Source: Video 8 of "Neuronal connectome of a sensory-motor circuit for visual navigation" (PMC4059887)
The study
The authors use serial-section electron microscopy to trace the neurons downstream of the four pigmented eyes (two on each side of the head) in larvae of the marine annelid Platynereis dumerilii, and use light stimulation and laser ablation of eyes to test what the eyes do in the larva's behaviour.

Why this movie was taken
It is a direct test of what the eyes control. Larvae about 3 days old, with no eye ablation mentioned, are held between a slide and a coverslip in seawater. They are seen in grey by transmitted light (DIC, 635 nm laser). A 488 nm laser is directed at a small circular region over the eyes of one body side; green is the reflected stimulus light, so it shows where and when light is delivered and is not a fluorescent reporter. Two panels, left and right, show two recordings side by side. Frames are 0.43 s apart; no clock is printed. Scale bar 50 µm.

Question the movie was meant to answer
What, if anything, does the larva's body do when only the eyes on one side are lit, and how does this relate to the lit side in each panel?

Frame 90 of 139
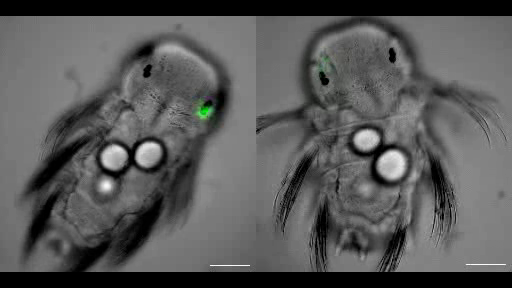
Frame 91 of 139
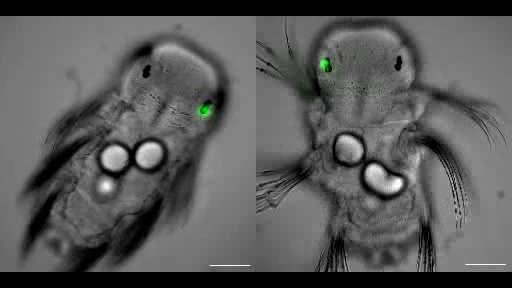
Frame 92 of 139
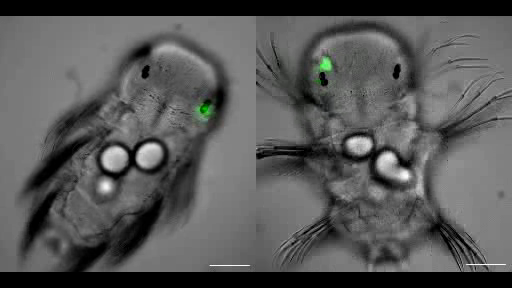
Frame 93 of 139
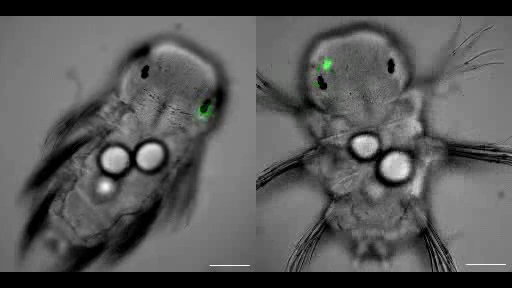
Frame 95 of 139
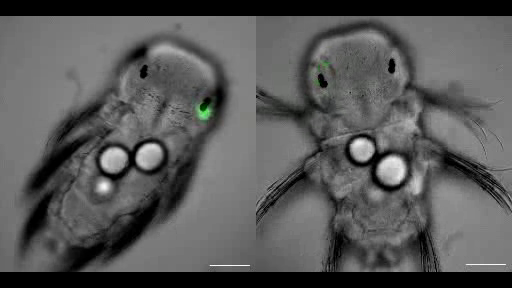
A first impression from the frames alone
A sudden whole-body action with staggered left and right chaetal strokes interrupts the visual turn. Roughly 4 s into illumination the bend collapses in one frame (91) and the lit flank's chaetae sweep forward while the opposite mid-trunk parapodium is drawn in. At frame 92 the trunk is short and the opposite chaetae point forward; by 93 they sweep back. The two sides are out of step by about one frame. Inference: this could be one cycle of an alternating crawling-type parapodial stroke, or a startle with a side bias, rather than a symmetric startle. It occurs once, so a link to the light is unproven.

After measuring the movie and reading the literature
Worm larva breaks its light-turn with one leg-stroke
While bending in response to light on one side's eyes, one trapped worm larva suddenly swung the bristle-bearing appendages of the lit side forward, and those of the other side up to half a second later, and then settled back into the bend; it happened once in eight light periods across two larvae, so nothing shows that the light caused it.

The link to light is not shown, and the tests that could show it (many larvae, matched dark periods, fast film) cannot be run here. There is one event: in 1 of 2 larvae, and in 1 of 8 light trains (1 of 4 right panel, 0 of 4 left). Green is visible in about 46% of right-panel frames, so falling in light means little. The fourth train bent the same larva to 17.1 deg on the same side without a burst.

The event itself is real. The eyes on the image-left side of the right-hand larva are lit from frame 82 and its head tilts toward that side, reaching 19.8 deg. At frame 91, about 3.9 s in, decorrelation jumps to 0.94, against a median of 0.057 and a maximum of 0.25 in the other larva.

The left-right stagger holds. At frame 91 the first and second chaetal bundles on the lit side have swung out, while the opposite first bundle is at rest and the opposite second parapodium is drawn inward, denting an oil droplet. At 92 the opposite bundles point forward; from 93 they sweep back. Second-pair angles at 92 and 93 are 92 then 64 deg on the lit side, 116 then 84 deg on the other. Chaetae are beside the head in frames 91-93 on one side, 92-94 on the other, and nowhere else in the movie. The sides are compared along the same scan rows. The true lag is anything up to about one frame.

Two parts of the first reading do not hold fully. Tilt falls to about 6-7 deg and is back to 14 deg by frame 93, still lit. The trunk is not shortened at 92; by eye its rear end lies slightly farther back than at 90.

What is it? The known startle is left-right symmetric with very short delays, so a canonical startle is unlikely. The published crawl cycle, about 0.7 s in one example, draws in, swings forward and tilts back with opposite sides diverging. But crawling runs from the rear forward, whereas here the rear pair moves late and, by eye, on both sides together, which suits a lopsided startle better. I favour a single crawl-like or struggling burst (45%) narrowly over a lopsided startle (37%).

The source paper reports and plots bending only. The nearest paper opened is PMC9876572. What remains new is one such burst during a one-sided-light bend: a lead for fast filming, no more.

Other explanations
1) Lopsided or partial startle, about 37%. FOR: all parapodia are out in frame 92, chaetae fan, onset is abrupt with slower recovery, as in the published startle; a partial startle after physical disturbance is published; the late, two-sided third pair fits this better than crawling. AGAINST: the published startle was left-right symmetric in all responses, first-pair delay mostly below the limit at 230-350 frames/s; here one side is forward while the other rests; no trunk shortening seen; no vibration known.
2) Spontaneous twitch or slip under the coverslip, about 13%. FOR: once only; spontaneous twitches are published for slide-mounted larvae; head stays about 8 deg rotated after light. AGAINST: a passive slip does not swing chaetae on both sides.
3) Light-triggered switch from bend to limb stroke, about 4%. FOR: it falls in the train with the largest bend (19.8 deg, against 7.6 and 9.2 before), the first after the lit side changed. AGAINST: 1 of 8 trains; green visible in about 46% of right-panel frames, so chance overlap is likely; 3.9 s latency; the fourth train, same side, reached 17.1 deg with no burst.
4) Imaging, splice or codec artefact, under 1%: positions relax smoothly from 93 to 100; left and right differ on the same rows.

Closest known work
Nearest: PMC9876572 (opened): crawl cycles tracked in 4-day larvae, opposite aciculae diverging with left or right bending, and a partial startle. Same: draw-in, forward, back sequence and left-right difference. Differs: no eye stimulation or phototactic bend; posterior-to-anterior order. Its Figure 7 was not viewed. Left as new: only that one such burst occurred during a one-sided-light bend.
PMC6294549 (opened): vibration startle, all parapodia raised, slower recovery, left-right symmetric.
PMC12387772 (opened): says 3-day larvae do not crawl.
PMC13641892 (opened): crawling muscles by early- to mid-nectochaete; settlement appears to begin at 3.5 days.
PMC4477197 (opened): second visual connectome, nothing on parapodial action.
PMC5904973 (abstract only): shadow withdrawal, triggered by light decrease.

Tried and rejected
First eye tracker failed at 91 and 92 (merged blobs); the second fixed 92 but not 91, so 91 was read by eye. Raster skew as cause of the left-right difference: rejected, same rows. Automatic third-pair angle: unreliable, dropped; the head-edge finder returned row 0 in every frame, so body length was judged by eye. Flickering green as on/off within a train: not used, since pulses probably alias with the scan and the eye moves out of the fixed spot. Large frame changes in Video 10 (96-98) and Video 12 were attributed to filter removal and the stimulus pattern. Trunk shortening at 92: not found.

